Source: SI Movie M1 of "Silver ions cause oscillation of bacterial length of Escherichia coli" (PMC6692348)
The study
The authors use time-lapse microscopy to follow the morphology of individual live Escherichia coli bacteria exposed to silver ions (Ag+), and compare them with untreated bacteria.

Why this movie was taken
It is a main full-field recording of Ag+-treated bacteria. The strain is K12 Δhns carrying a plasmid for H-NS fused to mEos3.2, but the movie is phase contrast only: bacteria appear dark on a grey background and no fluorescent marker is shown. A growing culture (OD600 about 0.3) received 60 µM Ag+ (as AgNO3) and was placed on a 1% agarose pad made with growth medium containing 60 µM Ag+, in a sealed chamber at room temperature, with a 100X objective and an autofocus system. Single panel. Images were acquired every 8 s; the printed clock runs from 0 to 717 min, so the movie appears to show only a subset of frames (about 2.7 min between distinct images). Drift was corrected. Scale bar 10 µm.

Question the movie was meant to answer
How do the size and shape of individual bacteria behave over about 12 h in the presence of Ag+, and do all cells behave alike?

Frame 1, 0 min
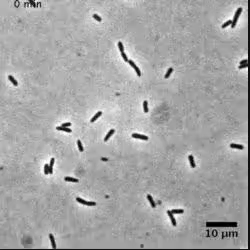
These are rod-shaped E. coli taken from a growing culture, each a protein-dense cytoplasm enclosed by an inner membrane, a thin peptidoglycan wall and an outer membrane. Normally, respiration and ion pumping sustain the proton motive force and turgor, MreB-guided wall synthesis lengthens the rod at nearly constant width, and FtsZ-directed septation splits it at midcell. Ag+ is known from other work to bind protein thiols, poison respiratory enzymes and damage the envelope. The movie asks whether 60 µM Ag+ stops growth, shrinks or deforms cells, and whether genetically alike cells share one fate. Size can report several processes here: elongation requires active metabolism and wall synthesis, while shrinkage would suggest loss of water, turgor or cell contents.

At 0 min the cells still look like a growing population. Most are smooth, uniformly dark rods about 3–6 µm long, and since phase darkness reflects dry mass, their cytoplasm appears dense and retained. Several are caught around division: a chain of rods joined end to end, a long cell bent at its middle, and V-shaped pairs that are probably recent sisters. Cells already differ in length and division stage, which might influence their responses. A single frame cannot show whether Ag+ has already halted growth.

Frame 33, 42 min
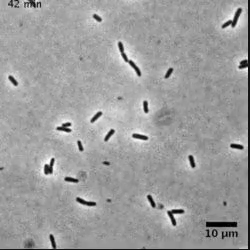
The cells have stopped growing, or nearly so. Over 42 min, rods across the field keep almost the same length and width, and none of the joined cells finishes separating. Room temperature slows E. coli, but in rich medium untreated cells would probably still lengthen by a visible fraction in this time, so the stasis points to early inhibition by Ag+. A lag after transfer to the pad could contribute, and this movie has no untreated cells for comparison. The block probably lies in energy supply or biosynthesis, since elongation and septation are both stalled.

Arrest is not lysis: the rods remain dark and smooth, so they have kept most of their dry mass, and they show no bulging or rounding. A short rod near the centre and the smaller member of a V-shaped pair may be slightly shorter or narrower, but the difference is near the resolution limit. The faint small specks shift together while the rods stay put, so they are probably debris in the optics rather than tiny cells.

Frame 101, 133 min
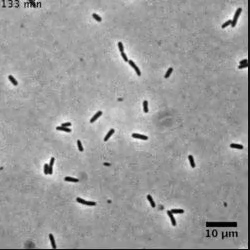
The arrest holds in most of the field, but one cell escapes it. The longer, kinked member of the small cluster keeps its length until about 75 min, then stretches from about 4.7 to 5.2 µm by 133 min, with its two ends moving apart and no measurable change in width. Lengthening at constant width is what continued wall synthesis would give, so this cell probably retains some metabolism despite Ag+; passive stretching of a weakened wall is also possible.

The other rods do not clearly lengthen, and neither the end-to-end chain nor the bent long cell completes a division. This makes a simple lag after transfer to the pad less likely, since more than two hours in growth medium should let exponentially growing cells resume elongation. Sustained Ag+ inhibition, probably through damaged respiration and thiol-containing enzymes, explains it better, but shape alone cannot identify the target or tell dormant cells from dead ones.

The cells stay dark, smooth and rod-shaped, so they have lost no large share of their cytoplasm. The slight shrinkage suspected earlier in the short rod has not progressed.

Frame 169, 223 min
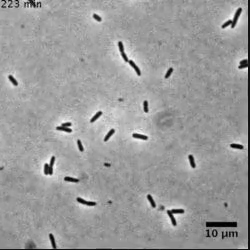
The longer, kinked member of the small cluster keeps elongating, from about 5.2 µm at 133 min to about 5.7 µm by 180–223 min, so it is now roughly 20% longer than at 75 min. Its width does not change and it stays dark, and the kink between its two halves sharpens into a notch, probably a septum. This fits residual growth at a rate far below that of a healthy cell, and then a slowing. If so, Ag+ has blocked biosynthesis unevenly among genetically alike cells; swelling of a weakened wall remains the alternative.

Nearly every other rod keeps its length and darkness. After almost four hours, wall synthesis and septation remain largely blocked, yet no cell in view has lysed. The steeply tilted rod to the lower right of the central rod gains about 0.2 µm, close to the resolution limit. The short upright rod near the centre shows a clearer midcell waist, but sharper focus could produce the same look. The central rod's ends shift back and forth by up to about 0.5 µm within tens of minutes, too reversible to be growth.

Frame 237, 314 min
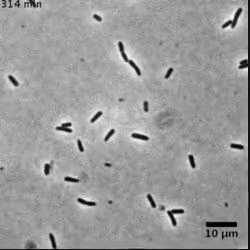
One cell lyses, ending its slow growth. The kinked clustered cell that had been lengthening stays dark until about 261 min and is a pale, rod-shaped ghost in the next image, less than 3 min later. Both halves empty together, so if the notch is a septum they probably still shared cytoplasm. So fast a loss points to sudden envelope rupture. Shape-retaining, protein-depleted ghosts are known from osmotically burst E. coli [PMC3869158]. Adding or stretching wall while Ag+ damages the envelope may have made this cell vulnerable, but phase contrast cannot show which layer failed. The half beside the touching neighbour fades most within about 20 min. The neighbour stays dark, so lysis does not spread by contact here.

A second response begins without lysis. The short upright rod near the centre contracts from about 3.7 to 3.35 µm between 222 and 235 min and turns slightly paler. This 10% step matches the stretch that turgor gives an E. coli wall, about 9.6% in osmotic-shock experiments [PMC8418109], so its inner membrane probably became leaky and turgor collapsed. The bent long cell also shortens, more gradually, from about 6.3 to 5.9 µm. Most other rods remain arrested.

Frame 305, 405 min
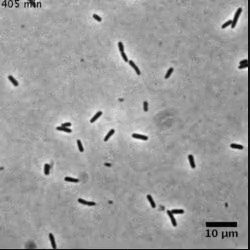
The slow contractions continue while most of the population stays arrested and no further cell lyses. The bent long cell shortens from about 5.9 to 5.6 µm and, from about 345 min, also turns paler. Its shortening began earlier, so water loss and falling turgor probably came first and escape of protein or other solids followed. The short upright rod near the centre goes the same way, from about 3.25 to 3.0 µm, and keeps paling. Losing water alone should make cytoplasm denser and darker, so the paling suggests that Ag+-damaged envelopes now release dry mass too.

In the end-to-end chain the lower member shortens to about 5.3 µm from 6.0 µm at the start, and the gap between the two members becomes clear after about 335 min. Retreating ends would open that gap passively, so it need not mean that septation has resumed; the waist within the upper member does not deepen.

The central rod shortens by about 0.4 µm, but it made equally large reversible swings before 240 min, so tilt or focus is a likelier cause than leakage. The lysed cell's residue persists beside its dark neighbour.

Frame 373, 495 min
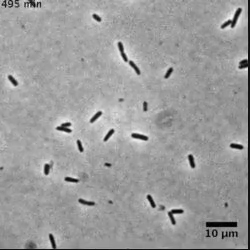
Another cell contracts abruptly. The more upright member of the lower V-shaped pair is about 5.4 µm long at 405 min, drops to about 4.9 µm between 407 and 414 min, then creeps down to 4.3 µm by 495 min. The first step, about 10% with no measurable change in width, fits sudden loss of turgor as an Ag+-damaged inner membrane becomes leaky and the stretched wall relaxes. Both of its ends retreat, including the one that touches its partner, so it shortens along its whole length.

The later, slower phase goes beyond what turgor loss alone normally gives, and the cell turns greyer as it proceeds, so protein or other solids probably leak out while the wall or its attached membranes shrink further. Its partner stays dark and nearly unchanged, so the failure belongs to one cell.

The bent long cell continues to shorten, from about 5.6 to 5.35 µm, and becomes clearly paler; the short upright rod near the centre also pales. The central rod drifts back to about 5.1 µm, again a reversible swing. The gap in the end-to-end chain widens, but its upper member's waist does not progress. No further rod lyses.

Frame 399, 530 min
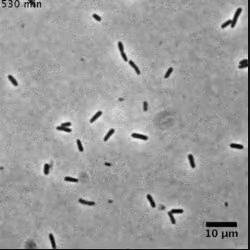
The contractions slow without stopping: the upright member of the lower V-shaped pair eases from about 4.3 to 4.2 µm and the bent long cell from about 5.35 to 5.25 µm. Both were shrinking steadily before, so these are continuous declines that level off. They may be nearing the unstretched length of a wall without turgor, with little or no new wall being made. Neither recovers, so these cells show no sign of repairing their membranes and rebuilding turgor, though stable size could not by itself show whether they are alive.

The short upright rod near the centre is now clearly paler than its neighbours, having faded steadily since it began to contract around 225 min, and is about 2.9 µm long. It has probably lost a share of its protein through a slow leak, quite unlike the abrupt emptying of the clustered cell. The other rods stay dark and arrested, and no cell lyses. The lysed cell's faint residue persists beside its dark neighbour, which still appears intact.

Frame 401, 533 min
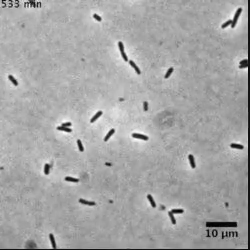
The arrested population does not visibly change over these three minutes: every rod keeps its length and shape, and no cell lyses. The upright member of the lower V-shaped pair stays near 4.2 µm, so it is in its slow phase rather than in a rapid volume change. This short interval adds little about growth, because even an untreated E. coli would probably lengthen by too little to measure. It does argue against fast turgor swings in these cells.

The upper member of the end-to-end chain shows a smoother waist, but the whole field, background included, is brighter in this image, so this is better explained by imaging than by a septum closing or fusing. The gap between the upper and lower members stays open, and it has widened as the two cells shortened.

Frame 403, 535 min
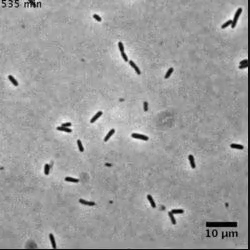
The population remains arrested over these two minutes: no rod lyses or measurably changes length, and the upright member of the lower V-shaped pair holds its size. So short an interval says little about growth, but it shows no sudden envelope failure like the one that emptied the clustered cell.

The waist in the upper member of the end-to-end chain is distinct again as the whole field returns to its usual brightness. A septum would not open and close with the image brightness, so the smoother look at 533 min was an imaging effect. The waist itself is probably a real constriction left by a division that Ag+ stalled, since FtsZ-directed septation needs GTP and continued wall synthesis, although phase contrast cannot show whether the two cytoplasms are already sealed apart.

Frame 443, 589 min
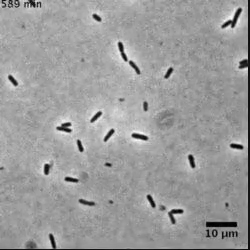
One more rod begins to contract while most of the population stays arrested. The slanted rod between the small V-shaped pair and the short upright rod held about 4.5 µm for hours, then from about 575 min shortens to about 4.2 µm by 589 min. It stays as dark as before, which fits early turgor loss with most protein still inside: water and small solutes leave through an Ag+-damaged membrane and the stretched wall relaxes. Its neighbours keep their lengths, so the onset is again particular to one cell.

The earlier contractions are still creeping on: the upright member of the lower V-shaped pair goes from about 4.2 to 4.0 µm, and the bent long cell hardly shortens but becomes a little paler. In these cells slow loss of contents probably outlasts the main loss of volume.

The remaining rods neither lengthen nor lyse, so Ag+ still blocks net growth nearly ten hours in. A peptidoglycan wall can keep its rod form without active metabolism, so this stability fits either dormant or dead cells. The waist of the chain's upper member does not progress, and the lysed cell's residue grows fainter.

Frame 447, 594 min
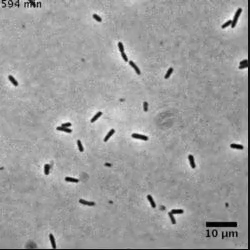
Nearly all cells hold steady over these five minutes, but another may be starting to contract. The short, steep rod just below the small V-shaped pair loses roughly 0.1 µm from about 3.7 µm, close to the resolution limit, while its neighbours do not. If it continues, this would be a further single-cell loss of turgor.

The upright member of the lower V-shaped pair is clearly greyer than its touching partner, but it does not pale further in this interval; its greyness built up gradually as it contracted after about 407 min. That history favours a real, slow loss of protein through a damaged envelope, although part of the drop in contrast could come from a slight tilt. The loss is far from that of the pale ghost left by the clustered cell, so it is not lysis. The dark partner again suggests that envelope failure is decided cell by cell.

The slanted rod that began contracting around 575 min stays near 4.2 µm. No other rod lengthens or lyses.

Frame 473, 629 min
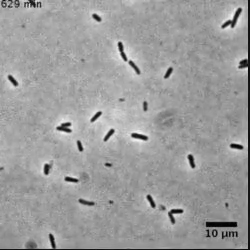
The short, steep rod just below the small V-shaped pair contracts, going from about 3.6 to 3.4 µm within minutes of 594 min and to 3.3 µm by 610 min. Counted from its earlier 3.7 µm, it has lost about 10% of its length while staying dark, the size of change expected when turgor falls and the elastic wall relaxes. The contraction then stops, so for now this cell keeps most of its protein.

The slanted rod near it shortens more gradually, from about 4.2 to 4.0 µm, also without clear paling. Two nearby cells have thus begun contracting within about 20 minutes of each other, after nearly ten hours, while others around them remain unchanged; the timing could be coincidence.

The upright member of the lower V-shaped pair eases to about 3.9 µm and stays greyer than its partner, and the short upright rod near the centre stays pale. Their loss of contents seems lasting, though slow. Elsewhere no rod lengthens or lyses, and the waist in the upper chain member does not deepen, which fits a division frozen partway.

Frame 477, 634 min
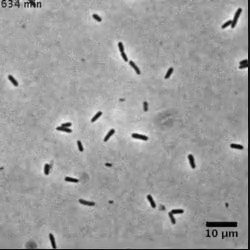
The population stays arrested over these five minutes: no rod lyses or measurably changes length, and the waist in the chain's upper member neither deepens nor opens. Even growing cells would lengthen little in so short a time, so the interval mainly shows that no envelope fails abruptly and no cell undergoes a rapid turgor change.

The short, steep rod that contracted around 596 min holds near 3.3 µm, with no rebound, so it has not rebuilt its turgor. The short upright rod near the centre stays paler than its neighbours, and its steady outline suggests that any further loss of dry mass is slow. The upright member of the lower V-shaped pair also keeps its length near 3.9 µm and remains greyer than its partner, consistent with a wall and membranes that still retain much of its protein, whether it is dormant or dead.

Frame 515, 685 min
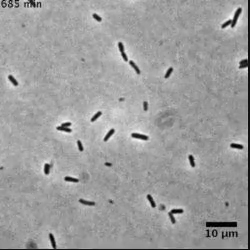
One more arrested cell contracts abruptly. The isolated, steeply tilted rod to the lower right of the central rod holds about 4.3 µm until 666 min, drops to about 3.9 µm within some five minutes, and creeps on to about 3.7 µm by 685 min. Its neighbours keep their lengths, so a focus change across the field does not explain it well. The cell is still about as dark as before. As in the earlier contractions, a first step of about 10% matches the stretch that turgor gives an E. coli wall [PMC8418109], so the likely cause is a sudden leak of water and small solutes through an Ag+-damaged inner membrane while most protein stays inside.

The slanted rod near the small V-shaped pair meanwhile reaches about 3.9 µm, where its contraction slows. More than 11 hours into the recording, cells thus still fail one at a time. The central rod's slight changes stay within its usual swings. No other rod lyses, and the waist in the upper chain member does not progress.

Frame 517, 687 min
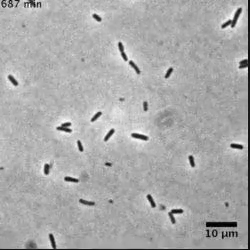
The population stays arrested over these two minutes: no rod lyses or clearly changes length. The steeply tilted rod that contracted around 668 min is near 3.65–3.7 µm and does not rebound, so its wall has not been stretched again by renewed turgor. So brief an interval cannot show whether it has reached a plateau or is still creeping shorter.

The rods look paler together, but the background brightens with them, so this is an imaging change rather than a shared loss of cytoplasm. The short upright rod near the centre stays paler than its neighbours. The interval is too short to show growth even in healthy cells, so it rules out only abrupt envelope failure or a fast volume change, and cannot say which of these cells are still alive.

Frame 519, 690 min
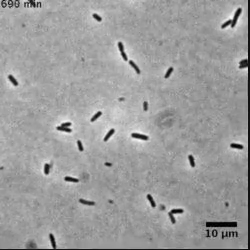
The population stays arrested over these three minutes: no rod lyses or measurably changes length. The steeply tilted rod remains near 3.65 µm, slightly shorter than soon after its abrupt contraction, and shows no recovery. The whole field, background included, returns to its usual brightness, so the rods' darker look is not recovered dry mass.

The upright member of the lower V-shaped pair remains greyer than its touching partner, and the bent long cell and the short upright rod near the centre also stay pale. All three contracted hours ago. They have probably lost a modest share of their protein through an Ag+-damaged envelope, while the wall still holds the rod form. A fixed tilt cannot be excluded for any one cell, but it is a less likely explanation for all three. The paleness does not progress here, so this is not lysis but an intermediate state between intact arrest and abrupt emptying.

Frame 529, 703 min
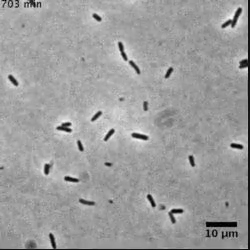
The population stays arrested for another 13 minutes: no rod lyses or measurably lengthens, and the waist in the upper chain member does not progress. Nearly twelve hours into Ag+ exposure, growth and septation remain blocked in every cell still intact, while most envelopes still hold a dense cytoplasm.

The steeply tilted rod shortens a little more, from about 3.65 to 3.55 µm, and now begins to turn paler. Its contraction around 668 min came first and the paling follows within about half an hour, the order expected if ions and water leave as soon as the inner membrane leaks and larger molecules escape more slowly.

The upright member of the lower V-shaped pair stays greyer than its touching partner, and the short upright rod near the centre also stays pale. This persistence favours a real, partial loss of dry mass, probably through an Ag+-damaged envelope, though a fixed tilt is not excluded. Neither cell is visibly emptying abruptly, so any leak must be slow or have stopped.

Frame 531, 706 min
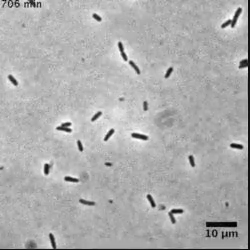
The population stays arrested over these three minutes: no rod lyses or measurably changes length, and the waist in the upper chain member does not progress. Even healthy cells would barely elongate in this time, so the interval only rules out abrupt envelope failure or a rapid turgor change.

The steeply tilted rod stays near 3.55 µm, so its slow creep appears to be ending. It shows no rebound, as expected if its wall has relaxed around a lower turgor.

Many rods look slightly paler together, but the background brightens too, so this is not a shared loss of cytoplasm. The upright member of the lower V-shaped pair stays greyer than its touching partner, but that difference does not grow. It has probably lost some protein earlier, yet there is no sign that a leak is advancing now.

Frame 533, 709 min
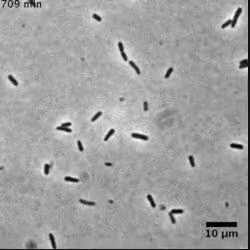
The population stays arrested over these three minutes: no rod lyses or measurably changes length, and the waist in the upper chain member does not progress. The steeply tilted rod stays close to 3.55 µm, with neither rebound nor clear further contraction. Healthy cells would also elongate too little to measure in this time, so the interval only excludes abrupt envelope failure or a fast turgor change.

The field as a whole darkens, background included, reversing the shared paling seen at 706 min, so neither change reports a gain or loss of protein. The upright member of the lower V-shaped pair still stays greyer than its touching partner, as do the bent long cell and the short upright rod near the centre. All three probably hold less dry mass after limited leakage through an Ag+-damaged envelope, although tilt may contribute and none is visibly emptying.

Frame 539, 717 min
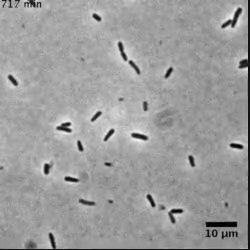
The population ends the recording still arrested: over these last eight minutes no rod lyses or measurably changes length, and the waist in the upper chain member stays where it was. The steeply tilted rod remains near 3.55 µm: after its abrupt step around 668 min it crept shorter until about 696 min, then held for some 20 minutes while remaining slightly paler. This fits a wall relaxed around a lower turgor, with some later loss of solids. The upright member of the lower V-shaped pair, the bent long cell and the short upright rod near the centre stay greyer than most rods without emptying.

Over nearly 12 hours, Ag+ appears to have blocked division in every cell and growth in almost all, but the cells have not behaved alike beyond that. One clustered cell lengthened by about 20% and then emptied abruptly, seven or so contracted by about 12–30% at different times, and most of the rest kept their size. Unequal envelope damage or Ag+ uptake probably underlies this spread. Without untreated cells or a viability test here, the movie cannot show which of the dark, intact rods are alive.

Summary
An E. coli rod holds its form because turgor stretches a peptidoglycan wall, and it elongates only while metabolism supplies new wall and cytoplasm. Under 60 µM Ag+, no cell completes septation from 0 to 717 min and nearly all fail to grow, probably because respiration and thiol-containing enzymes are damaged. Most rods stay dark, so they keep most of their dry mass.

One exception grows and then dies: the kinked cell of the small cluster lengthens by about 20% between 75 and 223 min, then empties in under 3 min near 261 min, leaving a pale residue.

Seven others contract, each at its own time. Five show an onset of about 6–11% within roughly 15 min or less: the short upright rod (about 228 min), the upright member of the lower V-shaped pair (410 min), the slanted rod (575 min), the short steep rod (596 min) and the tilted rod (668 min). The bent cell (6.5 to 5.1 µm) and lower chain member (6.0 to 5.0 µm) shrink gradually. A 10% step matches the wall's stretch by turgor [PMC8418109]. Slower shrinkage and often paling follow, so some solids probably leak too.

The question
The movie answers it partly. It clearly shows that cells do not behave alike: about a third of those in view contract by 12–30% (0.4–1.6 µm) with little measurable change in width and remain rods, one lengthens and loses its contents, and most of the others nearly keep their size. Compare 133 and 223 min for the lengthening cell, 254 and 269 min for its emptying, 405 and 495 min for the V-pair member, and 634 and 685 min for the tilted rod. The central rod's changes are reversible swings and do not count as growth or shrinkage. The movie has no untreated cells, so it cannot by itself establish that Ag+ is the cause; another movie of the study with dividing rods, conditions not labelled, shows about 20% lengthening in some 25 min. Small width changes are near resolution, and shape does not reveal viability.

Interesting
1. Contraction comes before paling. The bent cell shortens from about 240 min and pales from about 345 min; the tilted rod contracts around 668 min and pales only after about 690 min; the two rods that contracted at 575 and 596 min remain almost fully dark. This suggests that the inner membrane first leaks ions and water, and larger molecules escape later. Confidence is moderate, since tilt also lowers contrast and phase darkness is not a linear measure of mass. Quantitative phase imaging with a cytoplasmic fluorescent protein, a membrane-potential dye and propidium iodide would test the order.

2. The only cell that clearly lengthened is the only one that lysed, while its touching neighbour stayed intact. Residual wall synthesis or swelling in a damaged envelope might favour rupture, but one case cannot show this. Following many cells for growth before lysis would test it. The lower V-shaped pair likewise shows one member shrinking while its probable sister stays dark, so unequal Ag+ uptake, efflux or damage is a reasonable guess.

3. The gap between the two members of the end-to-end chain widens after about 335 min as both shorten, while the waist within the upper member does not progress. Shrinkage probably pulls apart cells that had already divided, without active septation. Confidence is moderate. Membrane and FtsZ labels, plus hyperosmotic shock as a purely mechanical comparison, would test it.

